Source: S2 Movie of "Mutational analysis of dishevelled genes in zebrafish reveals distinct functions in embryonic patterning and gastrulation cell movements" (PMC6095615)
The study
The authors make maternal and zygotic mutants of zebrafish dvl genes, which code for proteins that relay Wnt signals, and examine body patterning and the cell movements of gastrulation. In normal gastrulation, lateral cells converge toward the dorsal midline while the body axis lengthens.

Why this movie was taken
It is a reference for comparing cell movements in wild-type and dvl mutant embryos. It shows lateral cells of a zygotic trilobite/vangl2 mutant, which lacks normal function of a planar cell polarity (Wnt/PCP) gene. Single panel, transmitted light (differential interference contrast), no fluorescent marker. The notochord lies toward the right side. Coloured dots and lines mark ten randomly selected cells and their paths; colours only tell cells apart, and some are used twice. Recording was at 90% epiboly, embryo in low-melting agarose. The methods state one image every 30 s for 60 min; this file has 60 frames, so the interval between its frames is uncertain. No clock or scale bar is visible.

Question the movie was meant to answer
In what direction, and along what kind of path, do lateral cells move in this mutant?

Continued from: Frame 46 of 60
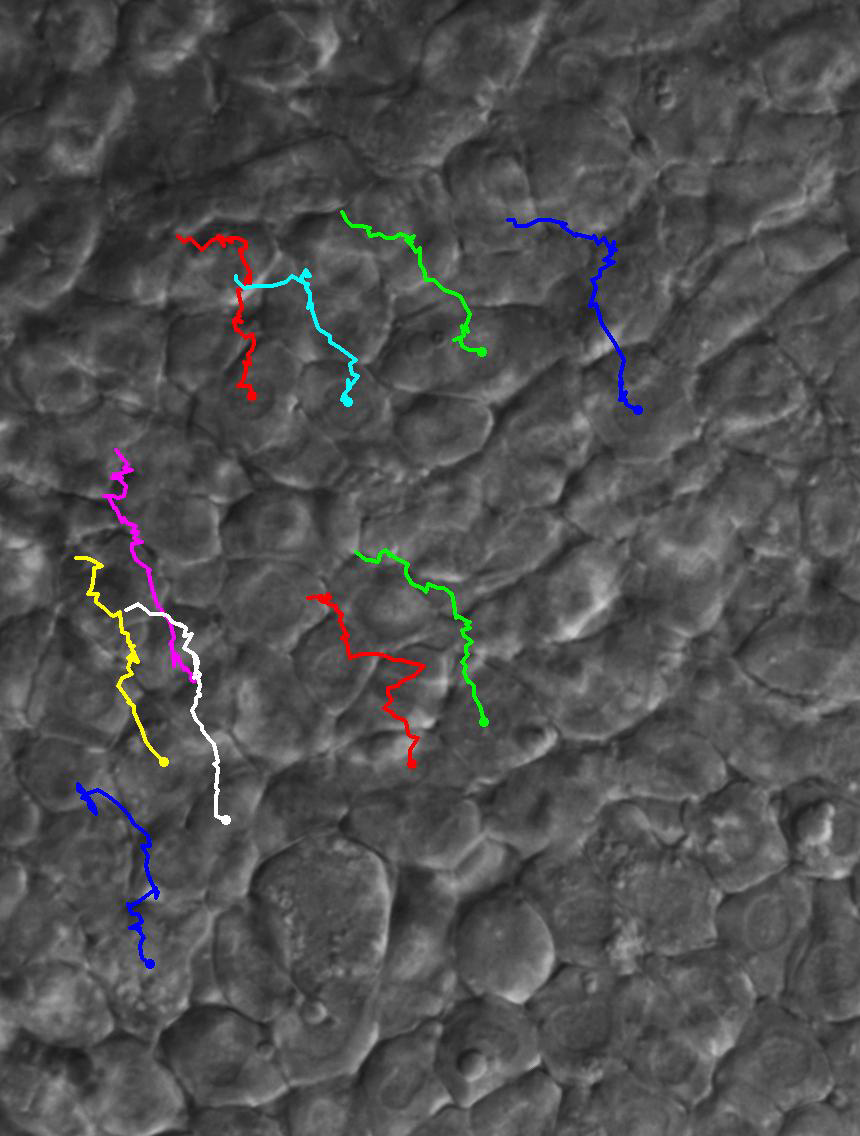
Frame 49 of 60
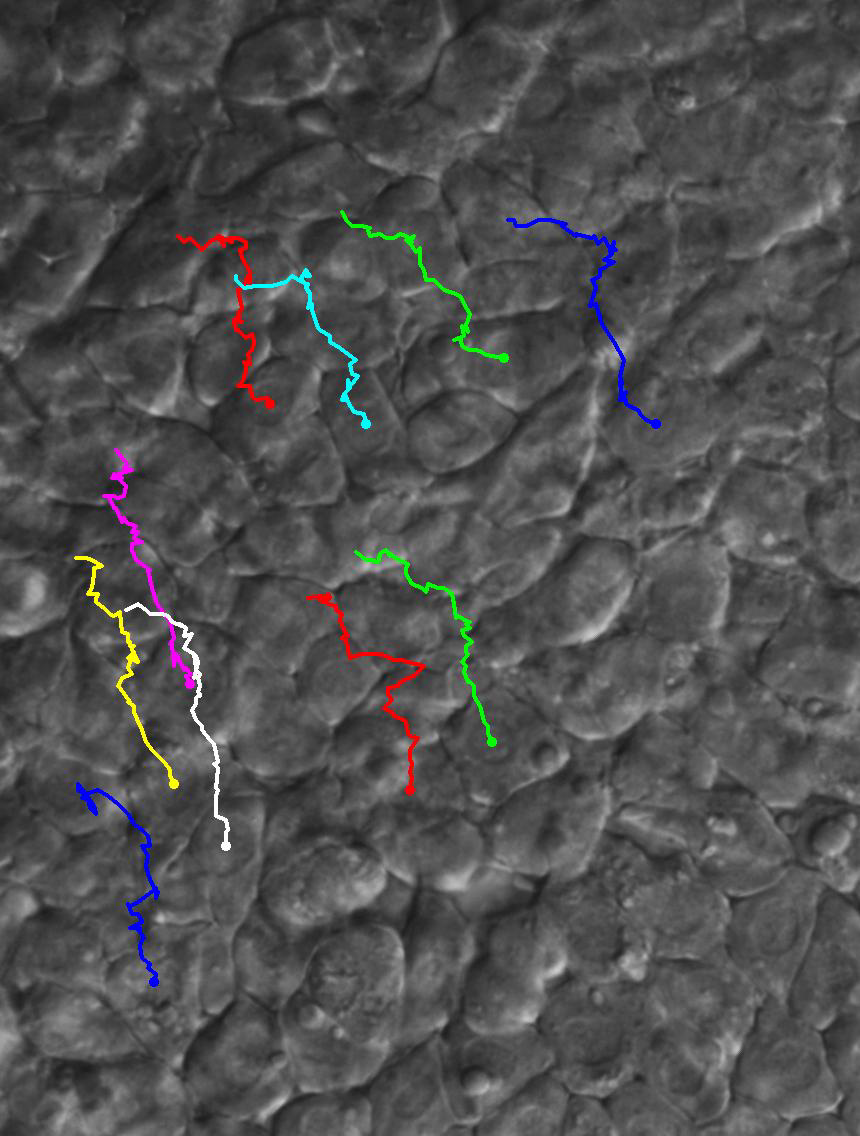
The large granular cell now divides. Its flanks pinch in, and within about two steps two granular daughters lie along the body axis, each in its own outline, with a cleft between them. Its large, smooth-edged outline beforehand fits rounding for mitosis. In zebrafish epiblast, Wnt/PCP signalling helps align divisions with the animal-vegetal axis (PMC7335183), but one division cannot test that here. The smooth round cell beside it lengthens axially and is indented at its waist, as by a cleavage furrow, so it is probably dividing as well.

The four marked cells farthest from the granular cell gain about a fifth of a cell diameter dorsally. The late turner and one far-lateral cell instead travel about a quarter axially with no net dorsal gain, and another far-lateral cell retreats slightly. The vesicle-bearing cell also slips about a sixth axially, so shared flow carries much of that motion. Regional flow with unreliable dorsal steering still fits best; two divisions side by side add local pushing.

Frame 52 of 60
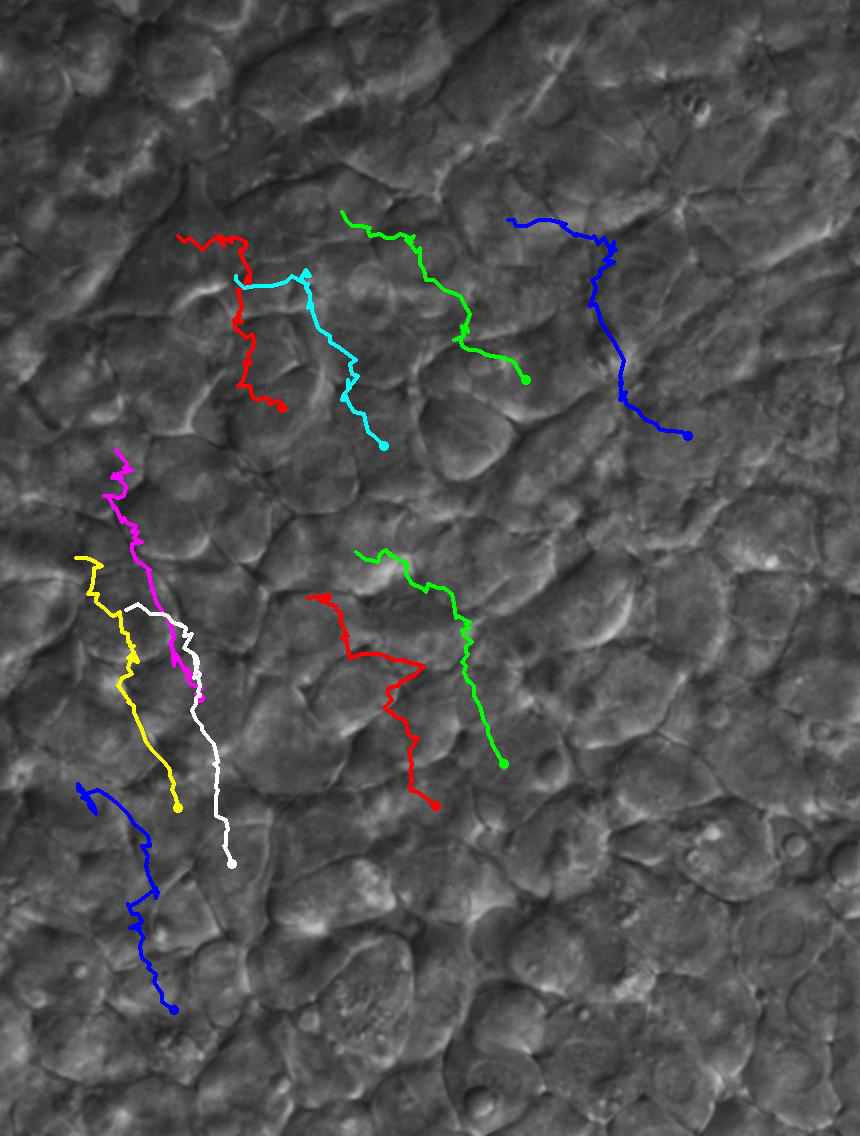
The flank converges again, weakly and together: all ten marked cells gain ground toward the notochord while still slipping along the axis. The cell nearest the notochord gains about a third of a cell diameter, mostly in one step, and the late turner about a quarter, steadily. The two far-lateral neighbours gain almost nothing dorsally and travel mainly axially. The vesicle-bearing cell also slips about a quarter axially, so shared flow carries much of that component. A round unmarked cell between two advancing marked cells moves less than half as far, so motility or local pushing adds to it. The late turner's renewed dorsal advance again suggests that its response to a dorsal cue is unstable, not lost.

The two granular daughters stay separate, and an oval neighbour on their lateral side pushes a tapered end into the gap between them. The smooth cell beside them has completed its own division: two rounded daughters, each clearly smaller than their mother, sit one behind the other. Toward the end farthest from these divisions, many cells are now elongated along a common oblique direction, so some shared alignment exists there although it is neither purely mediolateral nor field-wide.

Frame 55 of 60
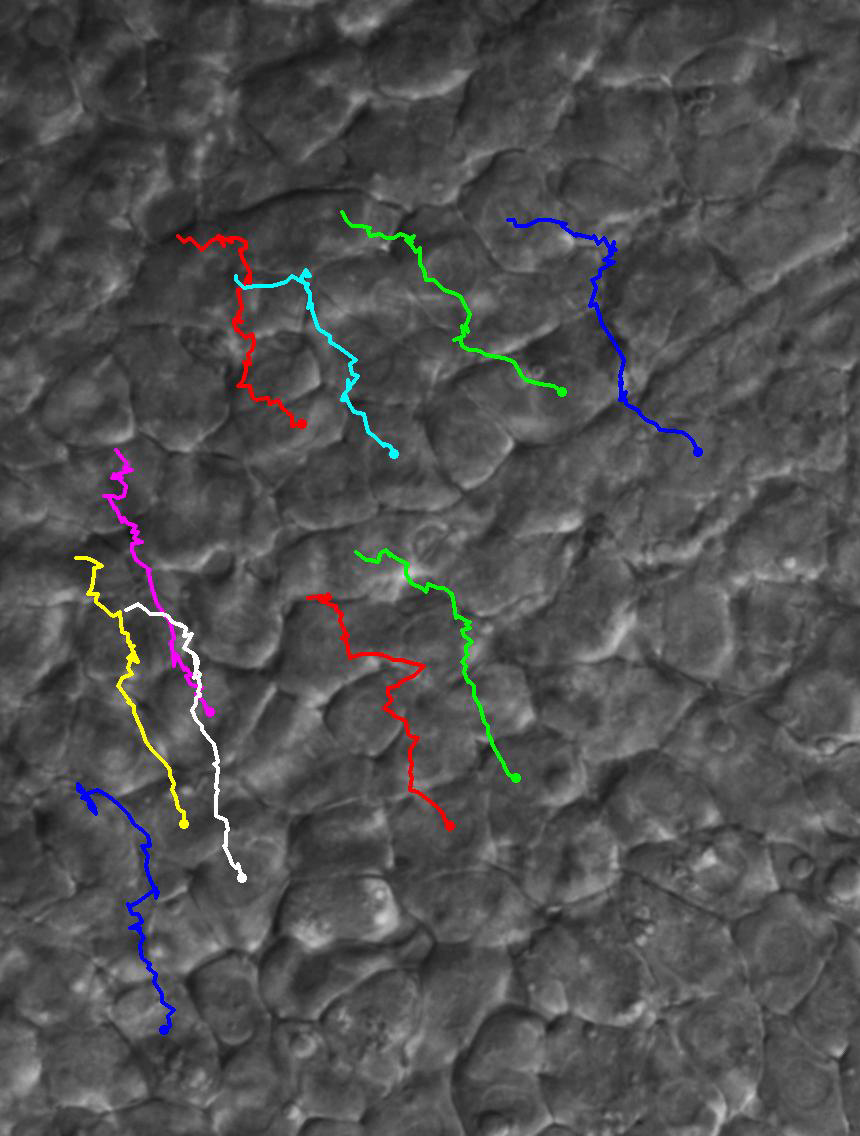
One mid-field cell now makes the strongest dorsal run, while most of the flank only creeps toward the notochord. This cell, the marked one laterally adjacent to the cell nearest the notochord, gains about two fifths of a cell diameter, quickly over two steps and more slowly in the third. Tissue around it gains only about a tenth, so shared drift cannot explain the run; the cell's own protrusions or local pushing probably do.

The cell nearest the notochord slows to about a tenth, and the late turner gains about a seventh while slipping farther axially. The far-lateral cell nearest the granular daughters turns slightly lateral. The bright-edged granular daughter and a round cell beside the mid-field pair slip about a sixth axially with little dorsal gain, so flow or embryo movement mainly adds the axial component.

Cells without normal Vangl2 can thus still run dorsally, but not in concert. Between the two granular daughters, the oval neighbour draws out into a long taper that reaches dorsally through the gap. That resembles the start of a mediolateral intercalation, though it also simply fills the space opened by the division.

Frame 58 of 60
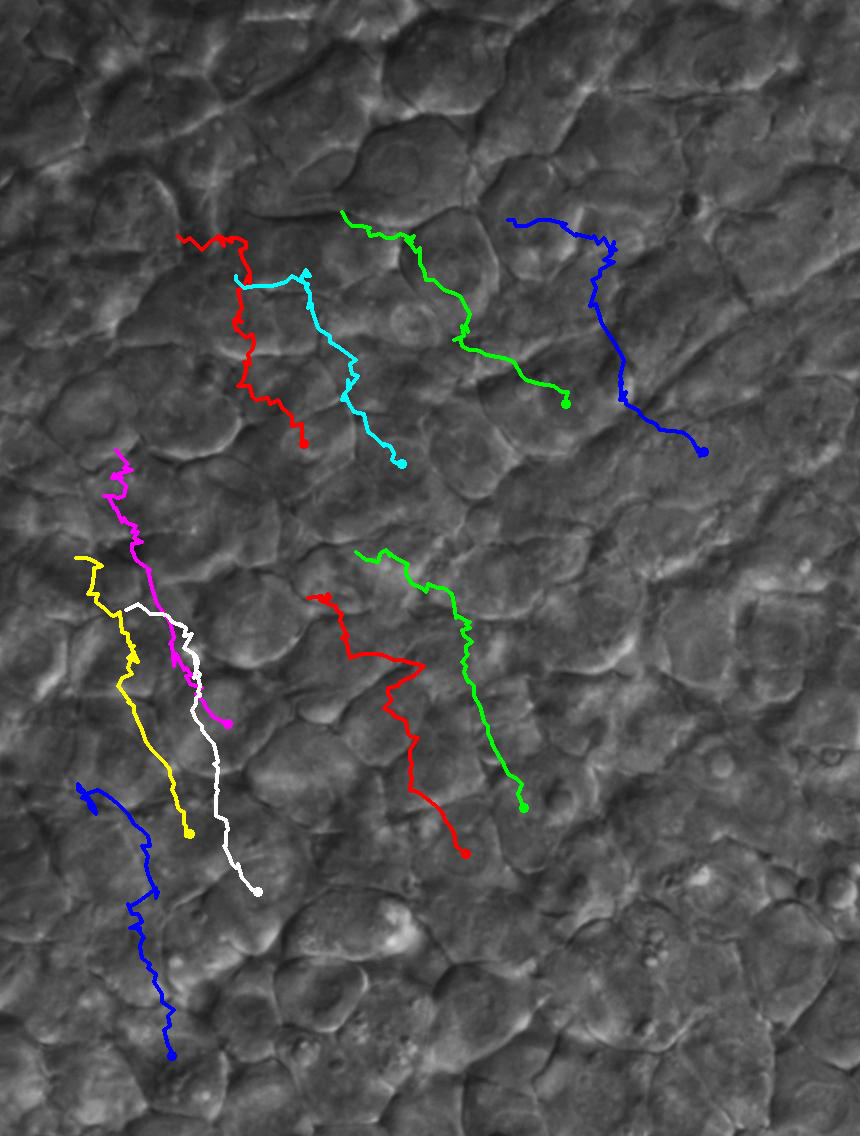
The mid-field dorsal run ends, and the flank returns mainly to slipping along the axis. The runner gains almost nothing dorsally and bends axially, while the cell nearest the notochord practically stalls. The mid-field pair and the far-lateral cell nearest the granular daughters travel about a quarter to a third of a cell diameter axially. The late turner also gains a sixth dorsally, as do two far-lateral cells. The bright-edged granular daughter shifts obliquely by about a fifth, so the tissue probably carries part of this, but a round cell just dorsal to it moves only about a tenth, so the flow is uneven.

The neighbour that had extended a taper between the two granular daughters becomes compact and oval. It probably retracted an unstable extension, so the daughters are not pushed apart by a completed intercalation, though focus changes too.

Across the movie, all ten cells end closer to the notochord, but nine have moved farther axially than dorsally, along bent paths. Dorsal movement thus persists without normal Vangl2. Unmarked tissue has slipped axially about as far, so that part of the deviation is mostly shared rather than individual steering.

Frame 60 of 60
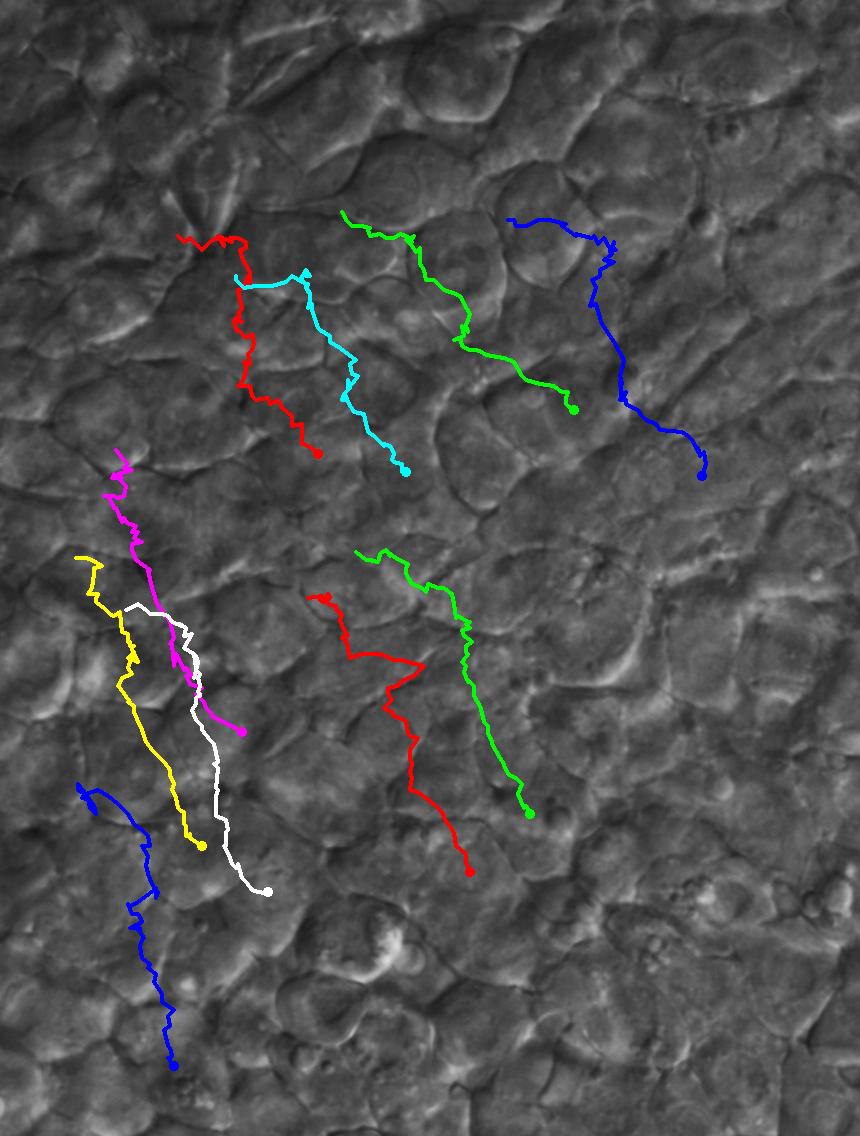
The flank ends with the same uneven, weakly dorsal movement. The far-lateral trio gains about an eighth of a cell diameter toward the notochord, one of them with no net axial slip, although the bright-edged granular daughter beside it slips axially by about a fifth. Local steering or pushing, rather than uniform drift, best explains that contrast. The cell nearest the notochord does the opposite: it turns almost purely axial, covering a quarter of a diameter over two steps. The late turner also goes mainly axial, and the former runner only creeps forward. The bright-edged daughter looks rounder, but focus has changed.

Overall, the ten cells finish roughly one to two and a half diameters closer to the notochord and two to three farther along the axis, on bent, often stalling paths. Unmarked tissue across the field has moved almost as far in both directions, so most of each path is shared with neighbours, through tissue flow or embryo movement. Cells without normal Vangl2 may still sense a dorsal cue but hold to it poorly; what separates individuals is a lead or lag of about half a diameter. Other studies report that convergence and cell polarity are reduced but not abolished in these mutants (PMC7250581); this movie alone cannot show the size of the defect.

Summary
Lateral gastrula cells normally migrate toward the dorsal midline, with Vangl2 and other planar polarity proteins helping to orient their protrusions and intercalation. In this vangl2 mutant the flank cells stay motile, but their heading changes. Times are in frames because the interval is uncertain.

- Frames 1–16: Most cells shift dorsally with growing axial slip; several far-lateral cells turn or reverse early.
- Frames 16–46: Axial movement dominates, about three times the dorsal gain. Some cells stall or retreat laterally (frames 25–31), and one mid-field cell alternates between dorsal runs and retreats.
- Frames 46–60: Dorsal gain partly recovers, mainly in the four marked cells farthest from the granular cell. The granular cell divides (frames 46–49) and its daughters stay separate to the end.

Unmarked tissue across the field moves almost as far as the marked cells, about one and a half cell diameters dorsally and two and three quarters axially on average. Each marked cell ends within about half a diameter of where its local flow would carry it. Most of every path is therefore shared motion, from tissue flow or embryo movement.

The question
All ten cells end closer to the notochord, by roughly one to two and a half cell diameters. Nine travel farther along the axis, by about two to three diameters, so the net direction is oblique. Their paths are bent, with stalls and short reversals; net displacement is only about half to three quarters of path length. Frame 16 shows the early dorsal movement, frames 31 and 46 the axial turn and reversals, and frame 60 the complete paths.

In the study's wild-type movie, marked cells instead gain about five to seven diameters dorsally and less than two axially, and the whole field flows dorsally with them. If the two movies share scale and interval, dorsal gain in this mutant is about a third of wild type. The movie answers the question clearly for direction and path shape, but only partly for the cells' own steering. One embryo of each kind cannot establish the size of the defect, and the movie does not show which axial direction is tailward.

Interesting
1. Neighbours stay together while the group spreads. Marked neighbours largely keep their arrangement, and the ten cells' mediolateral span widens by about a fifth by frame 60, the opposite of narrowing. This could mean little intercalation, with cells nearer the midline moving faster. I am fairly sure of the pattern, not its cause. Membrane labelling and tracking every cell in three dimensions, in mutants and wild type, would test it.

2. The axial slip is shared and graded. Unmarked tissue slips axially as much as the marked cells, and farther near the granular cell than at the opposite end. Uniform embryo drift would not give that gradient; axial stretching of the tissue could, with drift added. I am confident that it is shared, less so of its source. Tracking yolk and notochord landmarks, then subtracting their motion, would separate these.

3. Oblique alignment appears late, and only in part of the flank. Toward the end far from the granular cell, cell borders become more consistently oblique after frame 46, reaching about the level of the wild-type movie; near the granular cell they do not. Confidence is moderate because focus changes and this contrast favours some edge directions. Measuring membrane-labelled cell shapes at fixed depth in both genotypes would test it.

4. Several cells divide along the axis amid the migration. Smooth, round cells are replaced by two smaller ones at frames 24–25, 31–32 and 48–50, besides the granular cell. A neighbour then extends between the granular daughters and pulls back. I am sure of the granular division and fairly sure of the others. Nuclear labelling would show whether Vangl2 alters their orientation and whether divisions deflect neighbours.

